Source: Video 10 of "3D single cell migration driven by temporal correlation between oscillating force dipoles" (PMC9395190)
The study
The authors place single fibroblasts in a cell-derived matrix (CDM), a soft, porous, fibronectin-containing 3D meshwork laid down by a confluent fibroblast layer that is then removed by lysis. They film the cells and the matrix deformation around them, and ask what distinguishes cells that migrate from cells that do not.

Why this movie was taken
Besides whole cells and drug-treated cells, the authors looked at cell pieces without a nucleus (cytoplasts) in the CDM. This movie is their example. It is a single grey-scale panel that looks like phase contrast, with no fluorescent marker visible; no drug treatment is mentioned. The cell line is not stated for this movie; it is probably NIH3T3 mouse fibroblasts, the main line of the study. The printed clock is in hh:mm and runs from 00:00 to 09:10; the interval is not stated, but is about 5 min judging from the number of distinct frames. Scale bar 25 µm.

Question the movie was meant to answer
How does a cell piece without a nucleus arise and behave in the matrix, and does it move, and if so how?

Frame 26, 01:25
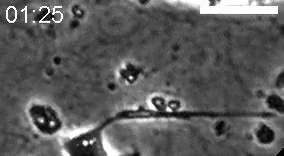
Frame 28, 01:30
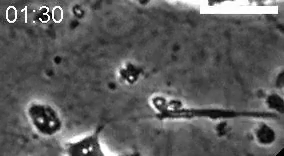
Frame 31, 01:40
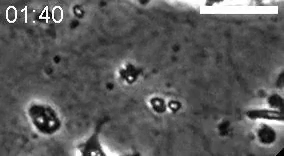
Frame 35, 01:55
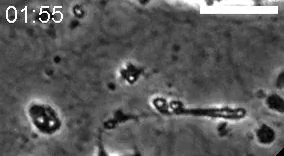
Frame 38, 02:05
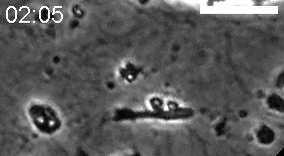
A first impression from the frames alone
The freshly severed end becomes the cytoplast's first leading front. The end torn from the body at 01:30 recoils until 01:40, then by 01:45-01:50 changes into an advancing dense tip. The formerly anchored arm tip becomes the rear and follows. Inherited polarity would predict that the old arm tip stays the front. Known biology offers a candidate: membrane rupture admits calcium and triggers actin assembly and membrane delivery at the wound, which could convert a cut end into a front. Loss of adhesion at the far end, or a residual link to the parent, could produce the same reversal.

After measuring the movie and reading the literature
Torn cell fragment leads with its cut end
In one fibroblast arm that tore off its cell, the torn end sprang away and about 10 minutes later led the piece back, but a second torn arm in another (drug-treated) movie did not do this, and the turn is the first swing of a back-and-forth motion the authors already plot.

The tests that the mechanism needs could not be run or came out against it. Nothing in the movie reports calcium or actin, and the old tip is out of view when it matters. The one other torn arm I found does not behave this way, and in this fragment the torn end accounts for only 3 of 8 extensions.

What is seen, in one fragment: after tearing from the body at 01:30 its torn end recoils about 29 µm by 01:40, then leads the piece back about 46 µm by 01:55, with a dense, irregular tip; the opposite end follows more slowly. At 01:55 the tip is a blob joined to the body by a thin thread darker than any of 51 empty frames. If that blob came from the parent, the last part of the advance would be lost and the earlier part kept.

What is not seen: the arm's far tip lies outside the field until 01:50. Its anchorage, its role as former front and its movement during the recoil are inferred, so 'first front' is unproved.

The turn then looks like the first swing of many. Two later extensions come from the torn end and five from the other, including the last four. Two measurements go against this reading: the first return is the fastest (4.4 µm/min, against at most about 3.7), and it comes at 10 min when later intervals are about 15-40 min. A leftover thread is a serious rival: one is visible at 01:30, possibly at 01:45, and the tip reaches the end of the parent's stump.

The parent carries the matching wound. Its stump darkens briefly to 01:45, which could be a wound response, but is gone by 01:50 and makes no front. In Video 9, under nocodazole, a neighbour's arm tears with both ends in view: the torn end holds still, then withdraws, and first extends about two hours later, after a bead has run back along the gap. The drug makes this an imperfect comparison. Laser cuts in the study draw actin and myosin and then contraction.

Figure 1-figure supplement 3c already plots this fragment and marks this turn; the text gives back-and-forth motion with reversals every 36 min or so in six cytoplasts. Only the naming of the torn end as leader, in one event, is left as new. Best account: recoil and first oscillation, about 60%; thread or track, 20%; wound-made front, 8%. Many untreated torn arms, filmed with both ends in view, would settle it.

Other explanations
1. Leftover thread or conditioned track guiding the piece back, about 20% as main cause. For: thread between parent and piece at 01:30 (gap -13) and perhaps 01:45 (-10; empty frames lowest -7); tip arrives at the end of the parent's stump, with darkening between them at 01:55 (-15; empty lowest -5); in Video 9 a bead travels back along the gap into the torn piece. Against: gap is near empty at 01:40 (-7) and 01:50 (-4); later excursions overshoot the stump to x about 10 with the parent gone.
2. Wound-made front (calcium, actin, membrane), about 8%. For: onset soon after the tear; actin and myosin gather at laser cuts in these cells. Also for: the parent's own torn stump darkens briefly (dark area 6 px at 01:30, 23 at 01:40, 17 at 01:45), which goes against my first statement that it only fades. Against: it is gone by 01:50 (0 px) and never becomes a front (weak control, parent leaving); the second torn arm did not advance; laser cuts give extension of matrix, then contraction within about a minute, not a protrusion; only 3 of 8 extensions are at the torn end.
3. Far-end adhesion failure and elastic pull-back, about 7%. Far end off field. Against: piece lengthens 38 to 46 µm and the torn end outruns the rear; that lengthening depends on the blob belonging to the piece.
4. Blob contributed by the parent, different object, or tracking error, about 5%.

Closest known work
PMC9395190 (opened, passages): nearest; same fragment, same turn plotted. Left as new: only that the leading end is the torn one, in one event.
PMC4552846 (opened, passages): Dictyostelium cut by microneedle; anucleate pieces bleb, nucleate pieces keep lamellipodia, so loss of the nucleus and not the wound is blamed. Passages read do not map protrusions relative to the cut.
PMC8257581 (opened, passages): intact MDCK cells on lines oscillate and turn toward track already visited. Same reversal, intact cells.
PMC7842960 (opened, passages): migrating endothelial cells fragment through faulty rear detachment; no fragment polarity in the passages read.
PMC7153896 and PMC7500557: abstracts only; microlane reversals, and nucleus dispensable for polarity and 1D/2D migration.

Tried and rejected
Could not be run: calcium or actin at the torn end (no marker); motion of the old tip at 01:30-01:45 (off field); enough untreated torn arms to test preference (only one). Ran and came out against the claim: second torn arm, Video 9; share of extensions at the torn end, 3 of 8. My earlier statement that no second severed arm existed was wrong and is withdrawn. Repeated frames and drift do not explain the motion. First kymograph misread static debris as cell, so ends were retaken. Searches for which end of a torn fragment leads found nothing.

